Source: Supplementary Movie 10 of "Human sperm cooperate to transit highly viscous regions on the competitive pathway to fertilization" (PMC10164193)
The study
The authors place raw human semen against media of different viscosity in a microfluidic channel (100 µm high, 1 mm wide), imitating viscosity contrasts in the female reproductive tract, and film how sperm swim singly and in groups, meaning sperm attached to one another in the head region with their flagella unbound.

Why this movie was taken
It is one of the controls separating the effect of viscosity from that of the polymer used to thicken the medium. It follows a sperm group migrating between a polyvinylpyrrolidone (PVP) medium of 65 cP and a methylcellulose (MC) medium of 50 cP nominal viscosity. PVP has constant viscosity; MC is shear-thinning. The picture is grayscale transmitted light with no fluorescent marker evident; the paper's assays used a 20× objective. It is a single view without labels. Whether the sample was donor (frozen-thawed) or patient (fresh) is not stated. No clock or scale bar is visible in the frames supplied, playback speed is not stated, and many frames in the file are repeats.

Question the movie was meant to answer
How do the sperm in a group move, and how are they arranged relative to one another, as they pass between the two media?

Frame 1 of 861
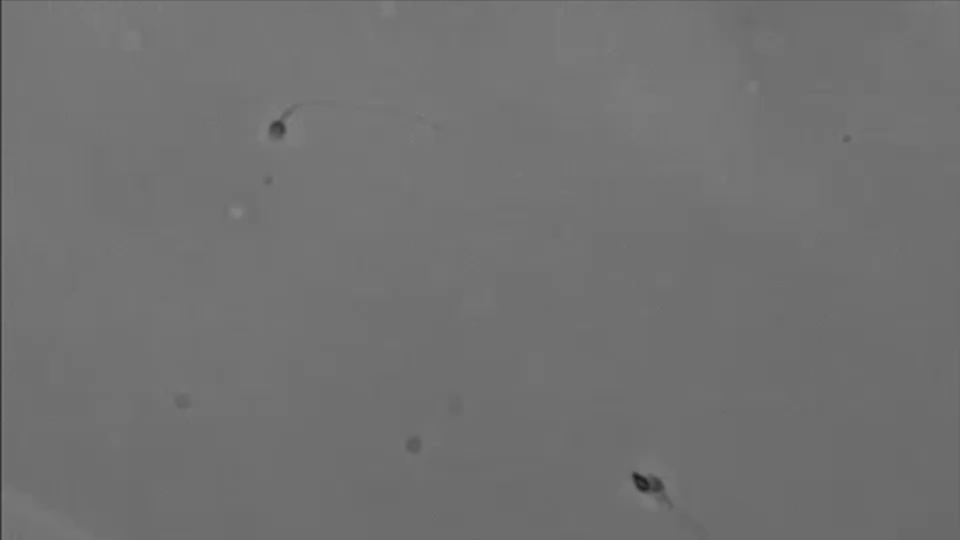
Human sperm are being filmed as self-propelled cells: a compact head carrying the DNA, a midpiece packed with mitochondria, and a flagellum whose axonemal dyneins slide microtubule doublets to send bending waves toward the tip. At this scale inertia is negligible, so thrust and drag both come from viscosity, and a thicker medium generally shortens and flattens the beat. Sperm joined at the heads share one load while each flagellum can still beat separately, so speed and heading should depend on how the heads are aligned and how the beats combine. The experiment tests whether that arrangement changes between PVP, whose viscosity stays constant, and MC, which thins under the shear a beating flagellum creates. A response common to both would point to viscosity rather than polymer chemistry.

At the start, one sperm lies apart, its rounded head joined to a flagellum that bends sharply near the neck and then runs nearly straight. Farther off, two dark head profiles sit in contact, one behind the other, with a faint flagellum trailing; this is probably the group, a pair, although the second flagellum cannot be resolved. One frame cannot show whether either is swimming, and I cannot place the boundary between the media with confidence.

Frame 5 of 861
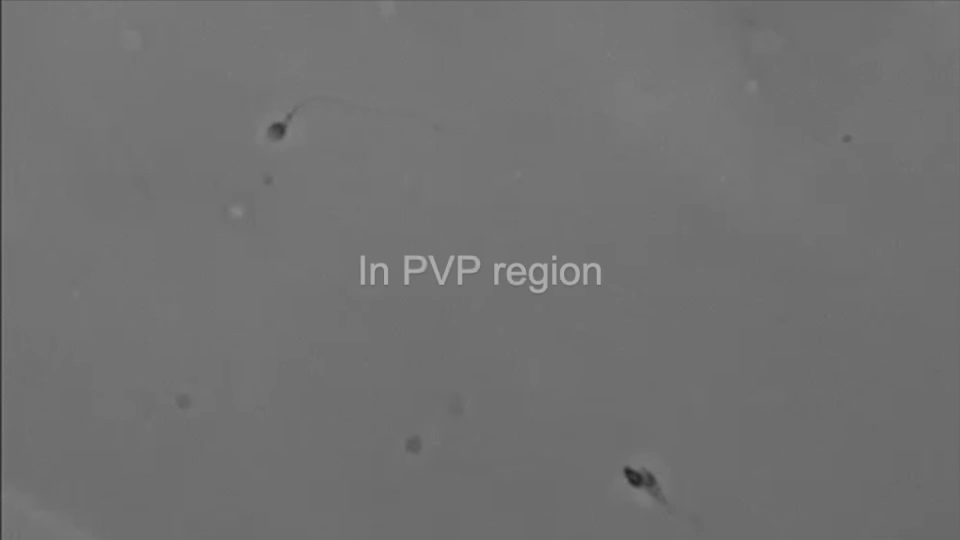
The joined sperm are swimming as one unit in PVP, the region named by the caption. The head pair advances by a fraction of a head length, leading heads first and trailing its flagellum, while nearby suspended particles stay put, so flagellar thrust rather than flow is carrying it. The two heads keep their contact and their one-slightly-behind-the-other order as they move, which suggests that the attachment withstands the thrust in this constant-viscosity medium. I still cannot separate the flagella, so whether both cells contribute, and whether they beat in step, remains open.

The lone sperm is also alive and beating: its head tilts and the bend near its neck changes shape, yet its head hardly advances. Probably this is part of one beat cycle, with the head swinging against the flagellum's bending; a cell stuck to the channel surface could look the same. The interval is too short to compare its speed with the pair's.

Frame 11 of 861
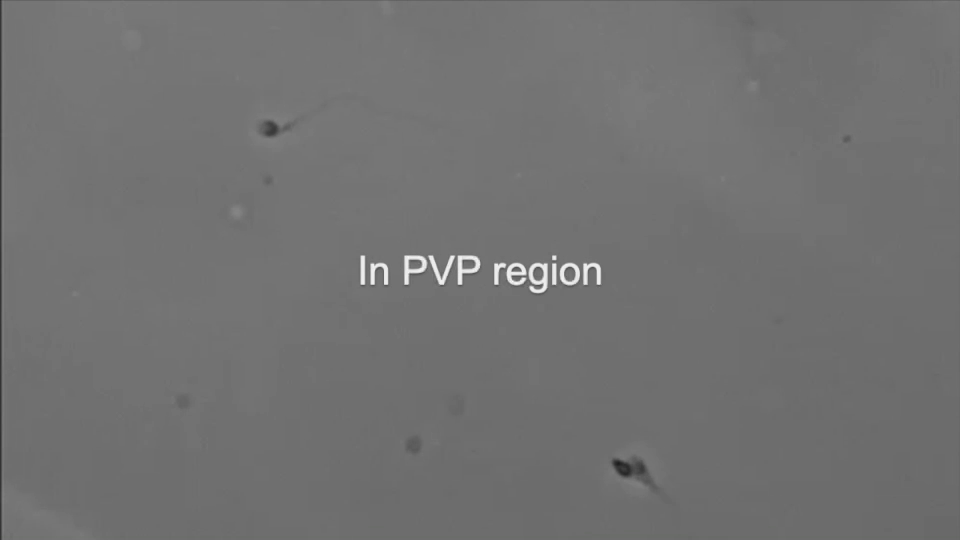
The lone sperm now shows how a single cell generates thrust in PVP: its bend, which sat just behind the neck, travels down the flagellum toward the tip, while the head swings into line and moves forward about half a head length. A bend passed tipward by the sequential activity of dyneins along the axoneme pushes fluid backward and the cell forward. Part of the head's shift may still be side-to-side swing, but net movement makes my earlier alternative of a cell stuck to the surface less likely.

The pair keeps advancing steadily, leading head first, by a little more than the lone cell, while suspended particles stay in place. Its heads stay attached, with the rear one now appearing slightly more to one side of the leader, probably because the unit rocks or rolls with the beat rather than because the cells have rearranged. With less than a full beat visible, this is not evidence that grouping raises speed.

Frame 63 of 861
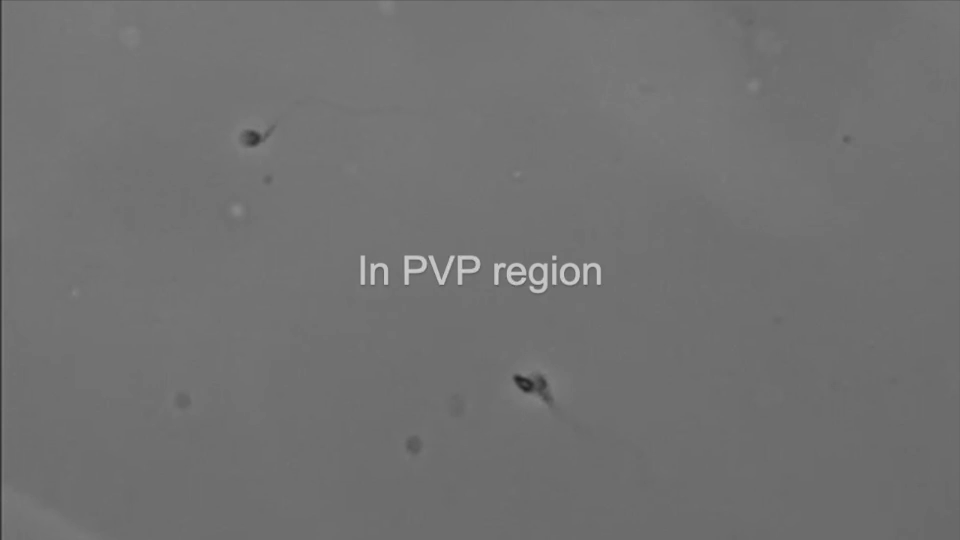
The pair now clearly outswims the lone sperm in PVP, covering about six head lengths while the single cell gains roughly one. The pair's advance is even and almost straight, and suspended particles stay in place, so its flagellar thrust is steady. The visible flagellum swings from side to side behind the heads as the heading holds, which suggests the sideways forces nearly cancel over each beat. The leading head stays in front with the fainter one behind and slightly to one side, so the attachment behaves as stiff and their arrangement has not changed.

The lone sperm keeps beating, but its head mostly swings back and forth, and its flagellum keeps arching toward the same side, so much of its effort probably goes into sideways motion. Shared thrust could explain the difference, but so could a weak or surface-hindered single cell; one comparison cannot decide. The second flagellum remains unresolved, so its contribution is still unknown.

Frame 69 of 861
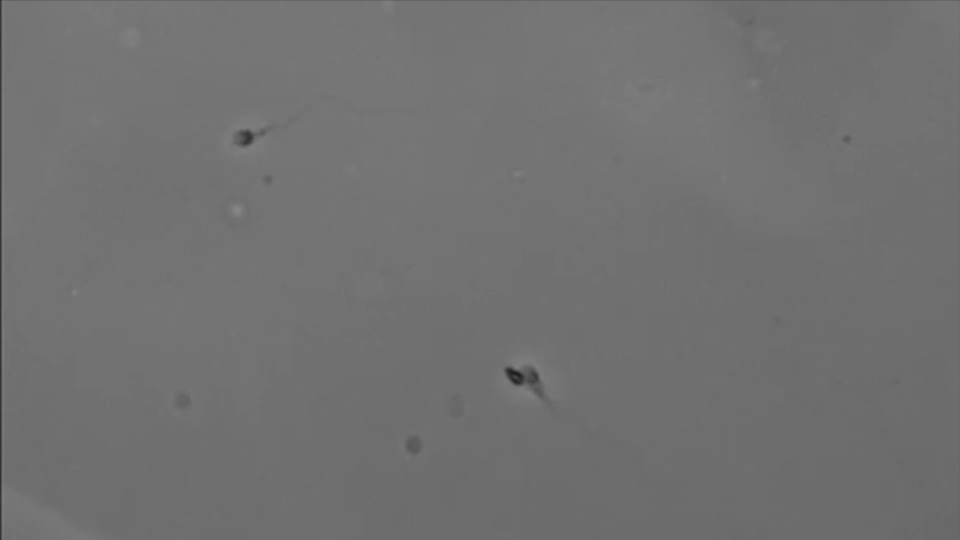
The pair is still driving itself steadily forward, advancing about half a head length with its leading head in front. The rear head shifts from beside the leader to nearly in line with it and back to the side, while the flagellum's base changes angle. A reversible change this quick suggests that the joined heads rock or partly roll as a unit with each beat, and that their attachment holds. Real slippage between the heads is less likely, though a small hinge-like movement at the contact cannot be excluded.

The lone sperm passes another bend from its neck to the middle of its flagellum as its head swings into line and gains about a third of a head length. That is close to the pair's gain here, yet its earlier net progress was far slower, so part of each forward surge is probably lost on recoil. Neither swimmer shows an abrupt change that would suggest entry into MC.

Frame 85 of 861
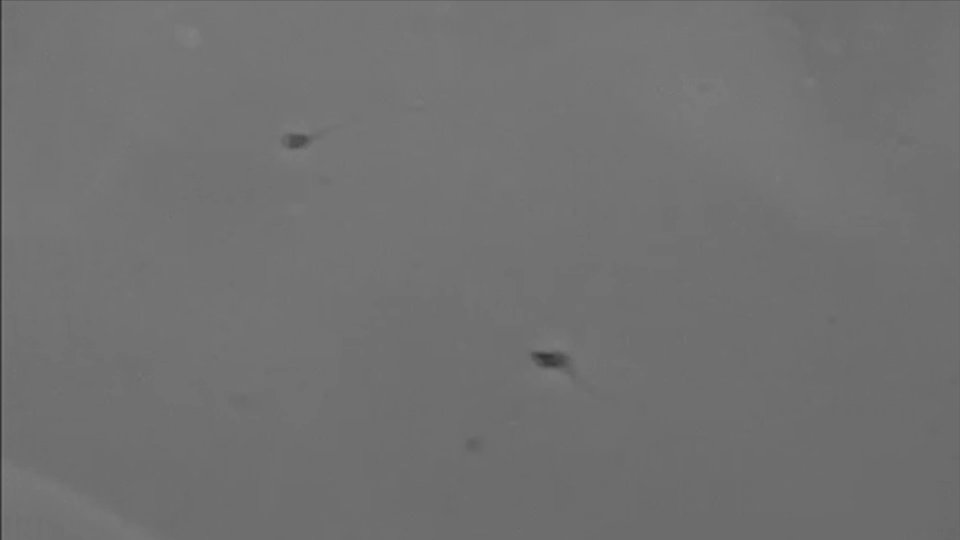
The pair keeps its even forward thrust while the lone sperm completes roughly one beat. Measured against the suspended particles, the pair gains about one and a half head lengths and the lone cell only about a third. Everything in the field shifts together in the last step because the view was moved and blurred, so neither swimmer has reversed.

The lone sperm shows where its effort goes. A new bend forms near its neck and the head swings sideways with no net advance; as the bend travels tipward, the head comes back into line and the cell surges forward. This supports the earlier idea that much of its beat is spent on sideways swing.

The pair advances in every phase, leader in front, with the rear head again rocking between nearly in line and slightly aside. Two beats out of step could smooth its thrust this way, but one strong flagellum with less head swing would also fit, and the second remains unresolved.

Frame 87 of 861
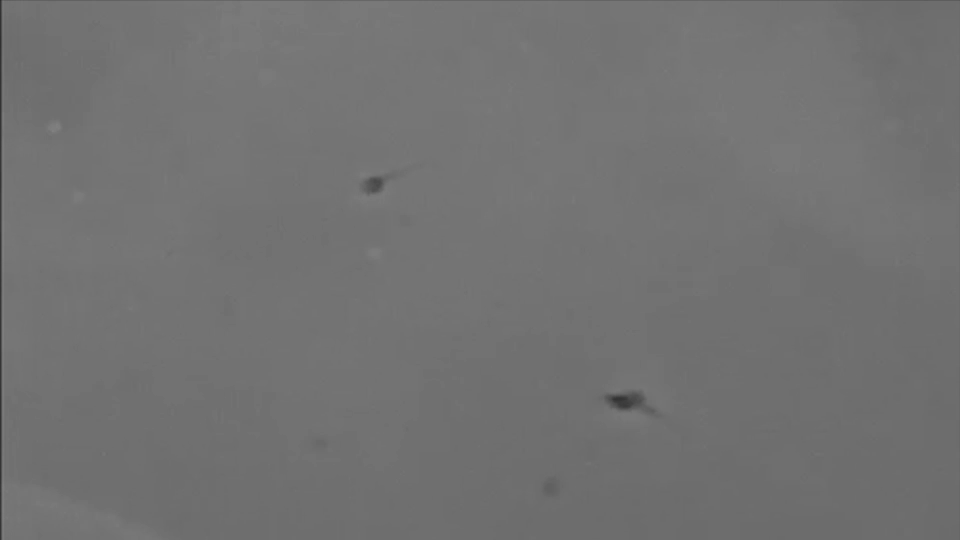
Neither swimmer changes its behaviour over this very short interval. The apparent backward jump belongs to the view, because the suspended particles shift by almost the same amount. Measured against those particles, the pair gains only about a tenth of a head length and the lone sperm has no clear net advance, a difference too small to add to the speed comparison.

The pair's heads stay joined with the leader in front, and the paler rear head again shows to one side. This fits the reversible rocking seen earlier rather than a new arrangement. The lone head turns out of its previous line and looks rounder. Human sperm heads are flattened, so a slight roll during the beat could expose more of the broad face, but blur in the previous frame could also explain the change in shape. Nothing here indicates entry into MC.

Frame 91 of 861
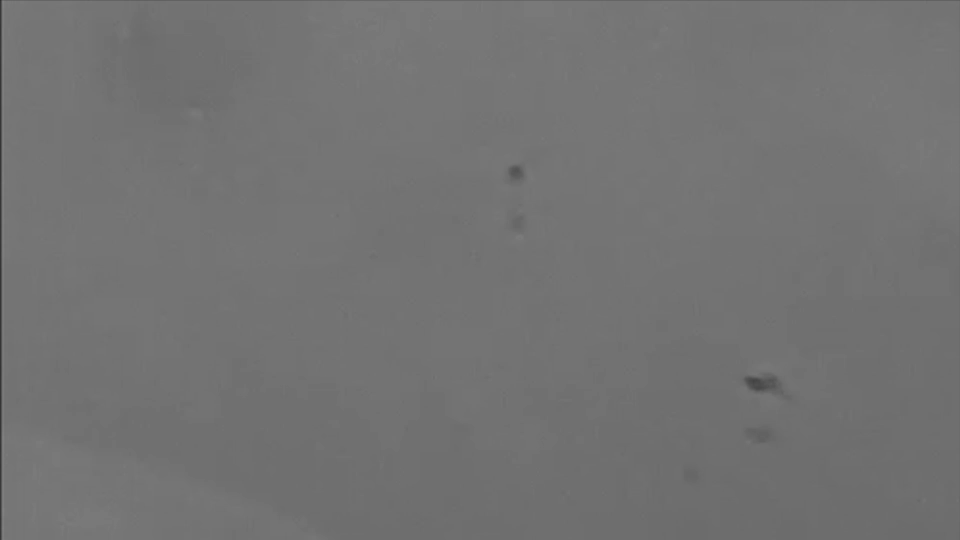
Neither swimmer changes course, and no new cells have joined them. The faint second profile beside the lone head and the matching one beside the pair lie at nearly the same distance and direction from their originals, so they are probably image echoes from the moving view. Their appearance is not evidence of a sperm detaching or of the group growing.

Measured against a suspended particle, the pair gains about a third of a head length, its usual pace, while the lone sperm has no measurable net advance. The pair's heads remain joined in an elongated profile with the leader in front and a flagellum trailing, so the attachment still holds, although blur hides fine changes in alignment. The lone head looks round and its flagellum almost vanishes; a roll or a focus change could do this, but blur alone would be enough. The pale strip at the edge of the field, present since the first frame, is more fully in view now; it is probably a channel feature, and nothing identifies it as MC.

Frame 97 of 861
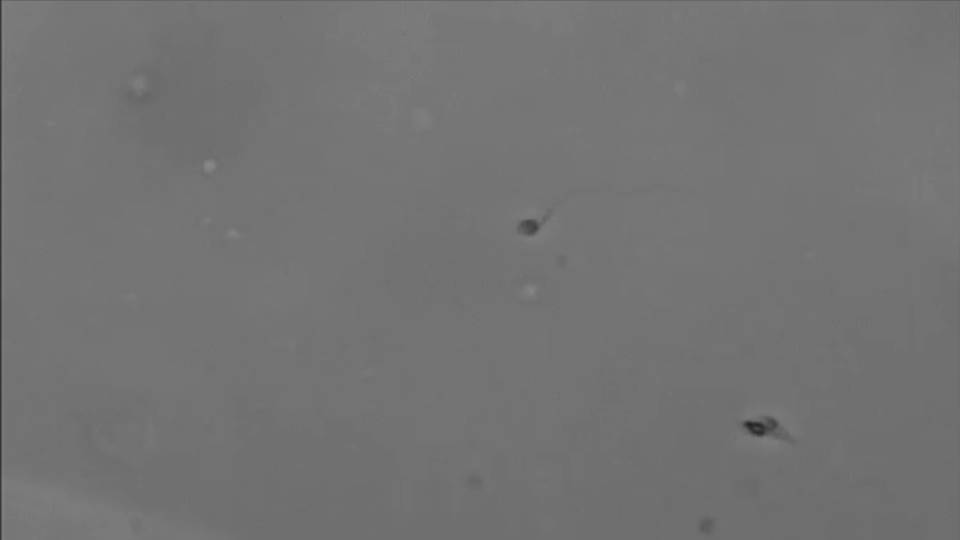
The pair again turns its flagellar thrust into forward progress, while the lone sperm spends this part of its beat turning its head. Measured against suspended particles, the pair gains about four-fifths of a head length and the lone cell less than a fifth. A bend close behind the lone cell's neck moves down the flagellum as the head swings toward its line of travel, the same phase that earlier came just before a forward surge.

The echo profiles have vanished, confirming that no sperm detached or joined. The pair's heads are distinct again: the darker leader is in front, with the paler one still attached behind and to one side. The bright centre of the leader, also seen before the view moved, is simply resolved again, so it gives no evidence of a new roll. The pair's arrangement is unchanged, and its second flagellum is still unresolved.

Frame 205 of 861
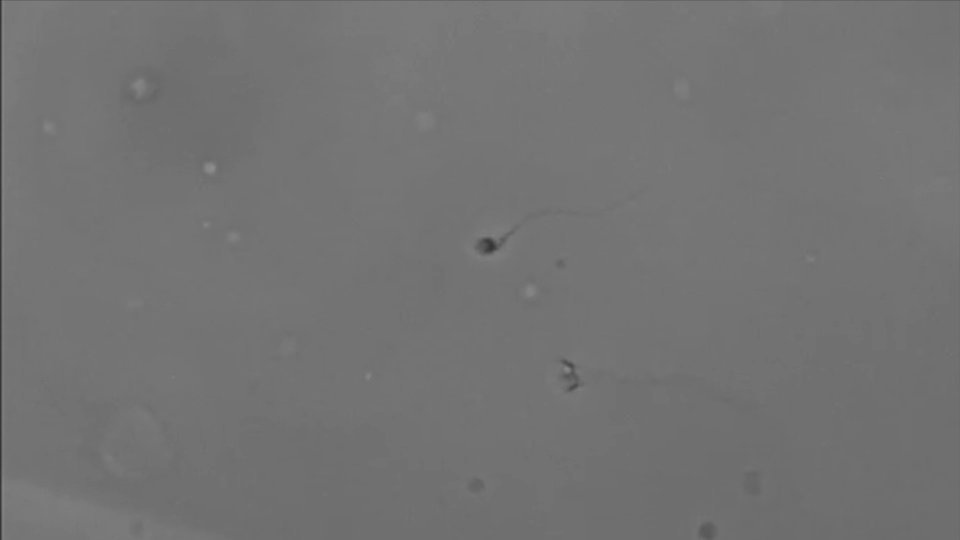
The joined sperm are now rearranging as they swim: the rear cell draws up beside the leader, so the staggered pair becomes nearly side by side. This builds progressively over several beats of the neighbouring cell and outlasts the earlier rocking, so I should correct my view of the attachment as stiff; it probably hinges or slides under unequal flagellar thrust. Rolling about the swimming axis alone would not remove the fore-aft stagger, though tilting of the whole pair could contribute.

The pair gains about nine head lengths to the lone sperm's two, and its course bends gently as the flagellar base swings into line behind it. Its advance slows modestly toward the end, when both heads become thin, splayed profiles. Flattened heads turning edge-on or leaving focus could produce this, so I cannot call it separation.

A long flagellar wave is now visible, but as a single strand. In a companion movie from the same study (Supplementary Movie 9) a pair's two flagella visibly run together behind the heads, so this strand may be both flagella bundled, or only one may be in focus. The lone cell keeps beating. The rearrangement happens before any sign of MC, so it cannot be assigned to MC.

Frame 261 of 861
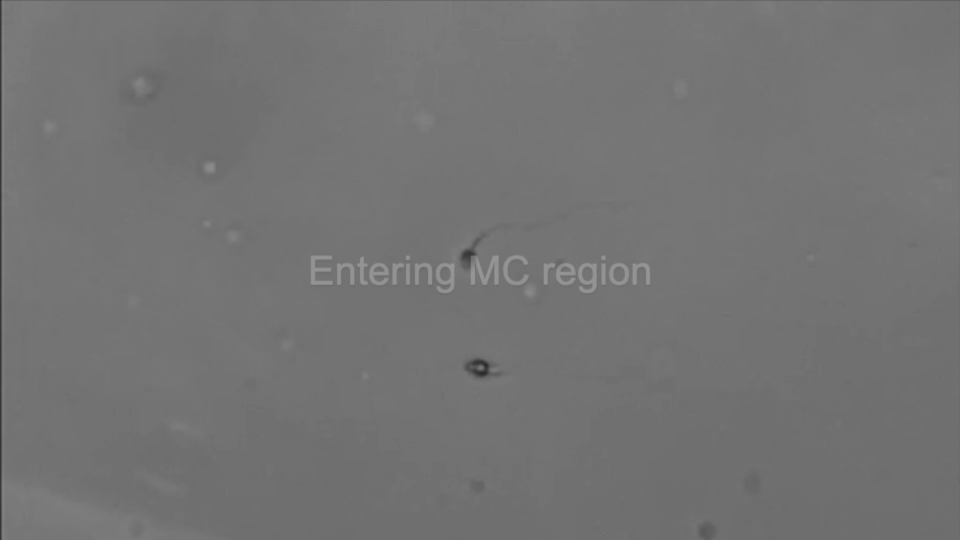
The pair stays joined as it reaches the caption-labelled MC region, and its splayed heads close into a compact, elongated profile pointing along its course. The profile changes progressively over about two beats of the lone cell, so beat rocking alone is unlikely. The whole pair has probably rolled until the heads overlap: in a companion movie from the same study (Supplementary Movie 9) a rolling pair repeatedly alternates between two heads abreast and one compact profile. The heads may also have hinged together, and the new bright centre allows a focus change. Two short, parallel strands now trail the heads, probably the two midpieces, the best sign yet that two cells point the same way. Their distal flagella remain unresolved.

The pair gains about four head lengths to the lone sperm's one, while the lone head keeps swinging with its beat. Both are motionless from just before the caption appears, so a playback pause is likelier than MC slowing them.

The rearrangement preceded the caption, but polymer mixing could blur the boundary between the media, leaving MC's role open.

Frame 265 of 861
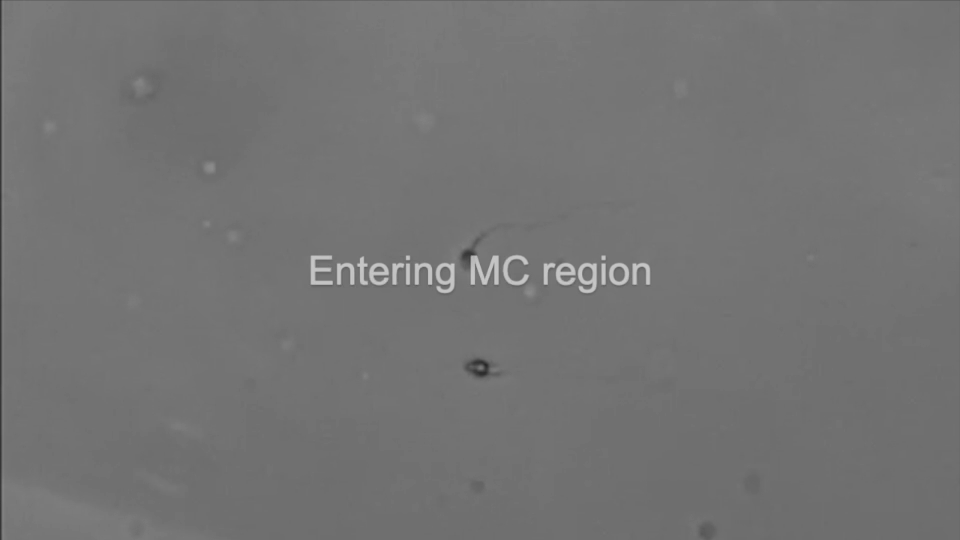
Neither the pair nor the lone sperm moves or changes shape while the caption brightens, which strengthens the earlier reading that playback is paused rather than that MC has stopped them. The lone flagellum keeps exactly the same arch behind the neck, whereas over a similarly short stretch at the start of the movie its bend and head angle changed visibly. MC could slow a beat or reduce progress, but it is unlikely to halt two separate swimmers at the same instant, in mid-beat.

The pair's compact head profile, bright centre and two short trailing strands are therefore the same held moment, and do not show that its closed arrangement is stable in MC. Whether the pair's speed or alignment changes there can only be judged once the cells beat again.

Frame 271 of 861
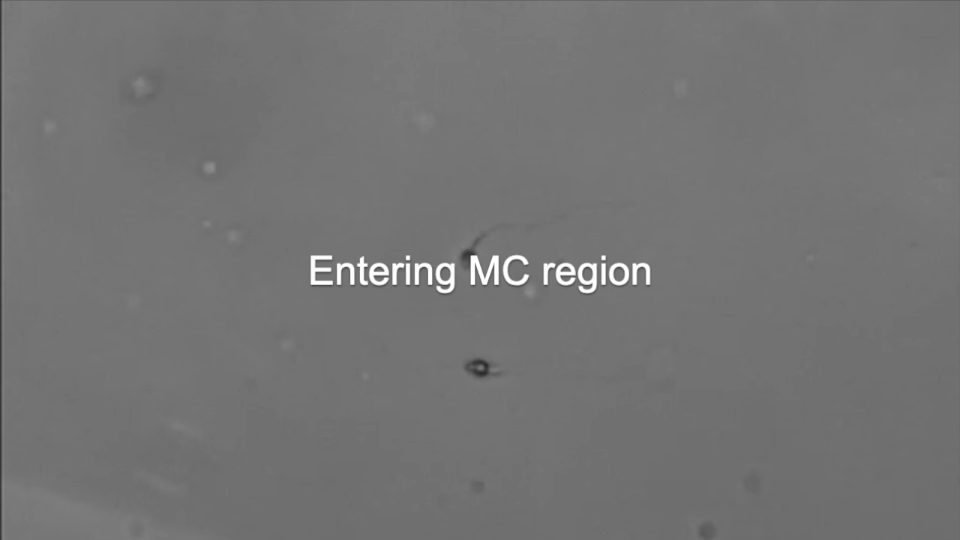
The joined pair and the lone sperm are still held in the same instant: neither moves, no flagellar bend travels, and only the caption gains brightness. This adds no evidence about how MC affects thrust, beat shape or the attachment between the heads, and it remains best explained by paused playback.

The held view does keep the pair's state at the labelled entry: heads closed into one compact profile, two short strands side by side behind them, and a very faint trace continuing roughly in line with the course. If that trace is the distal flagella, both cells probably push in nearly the same direction, but it is too faint to count them or compare their beat phase.

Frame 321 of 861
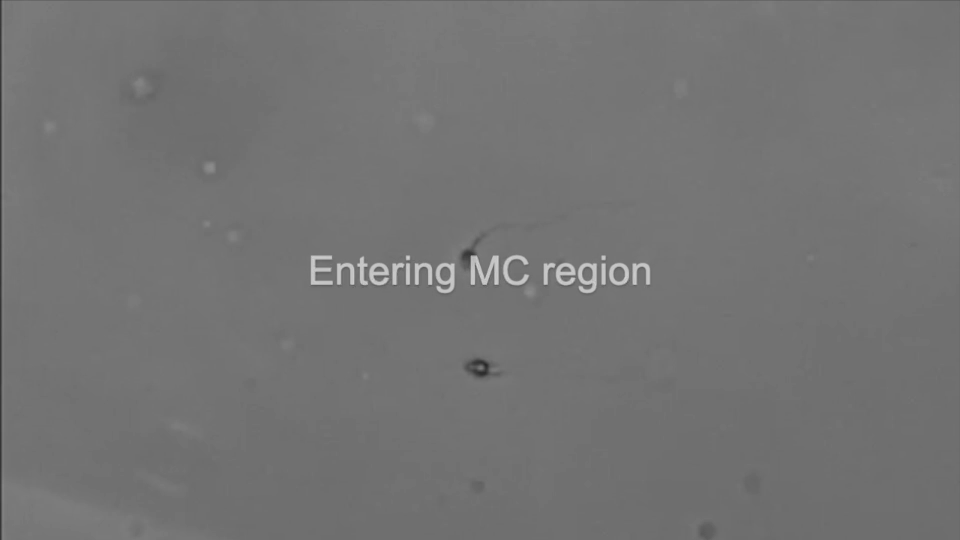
The pair and the lone sperm remain at the same instant of their beats, so this interval says nothing new about swimming in MC. The lone flagellum keeps its arch behind the neck and the pair keeps its closed heads and two short trailing strands, while only the caption fades. Living sperm could stop if their dyneins ran out of ATP or if they stuck to a surface, but two separate cells would not be expected to freeze together in every detail over so long a stretch, so paused playback remains the explanation.

The fading caption suggests that motion will soon resume. The held posture then serves as the starting point for MC: if the heads stay closed and the strands stay parallel over several beats, the compact arrangement is probably a lasting alignment; if they splay again quickly, it was more likely a passing roll or hinge movement.

